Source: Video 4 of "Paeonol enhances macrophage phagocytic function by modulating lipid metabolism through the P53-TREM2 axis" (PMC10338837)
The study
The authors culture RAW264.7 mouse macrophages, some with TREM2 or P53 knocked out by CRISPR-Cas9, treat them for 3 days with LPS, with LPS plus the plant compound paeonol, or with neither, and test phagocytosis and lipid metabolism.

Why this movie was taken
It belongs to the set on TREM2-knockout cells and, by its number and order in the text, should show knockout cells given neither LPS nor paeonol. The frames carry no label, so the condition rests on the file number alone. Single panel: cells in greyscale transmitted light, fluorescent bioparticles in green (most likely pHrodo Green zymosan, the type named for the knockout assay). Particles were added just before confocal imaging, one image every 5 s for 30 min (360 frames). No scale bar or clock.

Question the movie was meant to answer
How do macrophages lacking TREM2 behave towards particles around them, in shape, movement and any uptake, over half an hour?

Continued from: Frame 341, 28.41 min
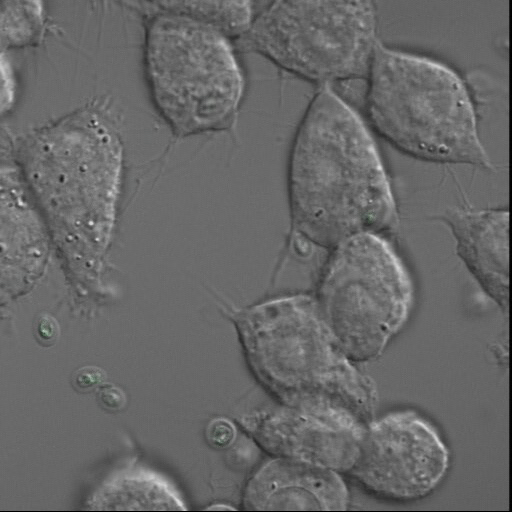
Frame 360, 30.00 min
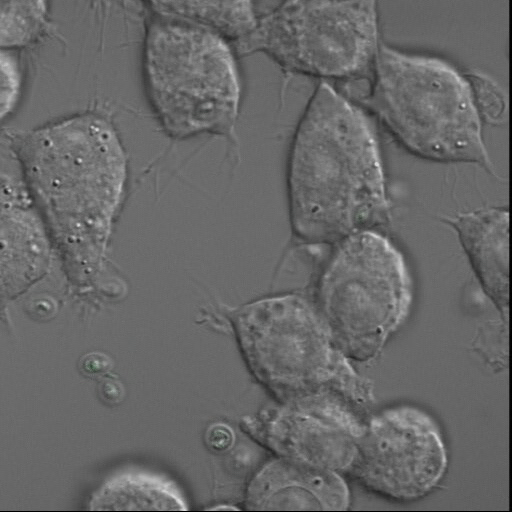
The spindle-shaped cell keeps its particle, so a phagosome is now the best reading. The signal stays inside its outline and moves inward with the retracting corner, while small unlabelled vacuoles become clearer nearby. It holds about the level seen before uptake, so acidification remains unproven, and a particle stuck above or below the cell is still possible. At this cell's long process, the other particle blurs again by 28.9 min but stays at the margin, probably tethered.

The uppermost rounded cell also keeps its labelled body, faint but still within the vacuole, as expected of a particle held in a phagosome.

The upper-right cell raises a curled ruffle that becomes a clear, ear-shaped sheet by 29.25 min, holding no particle signal. The central cell extends a thin loop from its old arm corner at about 29.5 min, which collapses into a tuft by 29.75 min; its vacuoles stand out, consistent with ongoing macropinocytosis.

Over half an hour, these presumably TREM2-lacking cells ruffle vigorously but show only two probable internalised particles, one of them seen going in; without control cells, this movie cannot say whether uptake is reduced.

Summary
Macrophages sample their surroundings with actin-driven filopodia, sheets and ruffles. When receptors bind a particle, actin raises a cup that closes into a phagosome, which then acidifies. These cells, presumably TREM2-lacking, kept the sampling machinery running for the whole half hour, but most contacts ended without capture. The central cell formed ruffles and vacuoles without particle signal from the first minutes, most likely macropinosomes. It spread a broad fan by 9.1 min, then withdrew that arm and extended the opposite end at 15.7–19.1 min. Its lower neighbour spread a lamella up to a particle pair at 10.5–10.9 min, but the particles moved off. The spindle-shaped cell arched membrane over a particle at 20.1–21.0 min, yet the folds collapsed and left the particle blurred outside its corner. A second cup formed around the same particle from about 25.0 min, and by 27.0 min the particle lay inside the cell outline with a rim around it; it then moved inward until the end. That sequence fits a failed cup followed by a successful one, although closure itself was not resolved. The uppermost rounded cell held a second labelled body in a vacuole from about 23.7 min; its entry was not seen.

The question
This movie answers the question partly. It shows behaviour well: the cells varied from rounded to spindle-shaped, stayed largely in place and remodelled their edges within minutes (compare 0.00, 7.60 and 13.62 min). Uptake was infrequent but not absent: one probable event followed as it happened, in the spindle-shaped cell (25.65, 26.91, 28.41 and 30.00 min), and one probable internal particle in the uppermost rounded cell (24.15, 26.99 and 30.00 min). A particle lying above or below a cell remains possible in a single focal plane. The engulfed particle's signal stayed near its level before uptake, so acidification is unproven. Several particles remained free at 30.00 min. The movie cannot say whether loss of TREM2 lowered uptake, because it contains no wild-type cells and the genotype and treatment rest on the file number.

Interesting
Macropinocytosis seems active in the central cell, whose ruffles precede vacuoles without particle signal (2.51, 7.60, 30.00 min). TREM2 may be dispensable for it. I am fairly confident of the fluid uptake, not of its independence from TREM2. Fluorescent dextran, with and without EIPA, in wild-type and knockout cells would test this.

A particle stayed beside the spindle-shaped cell's long process from about 13.3 min to the end without visible engulfment, while the same cell took in another particle at its opposite corner and free particles drifted. Binding may be uncoupled from cup formation at the process, or only some sites may be competent. My confidence is low to moderate, since particle identity is uncertain through blurring. Z-stacks with an actin reporter, outside-only particle staining and Dectin-1 blockade would help.

The uppermost rounded cell carried a blurred body at its margin from the start and raised a lobe over that side at about 12–15 min; later a vacuole there held a labelled body (24.15 min, still present at 30.00 min). It may have engulfed the particle out of the focal plane. I am fairly confident that the body is a labelled particle, but have little confidence in when it entered. Z-stacks, with a second, pH-insensitive dye on the particles and a LAMP1 or LysoTracker signal, would date the entry and show whether the compartment acidifies.

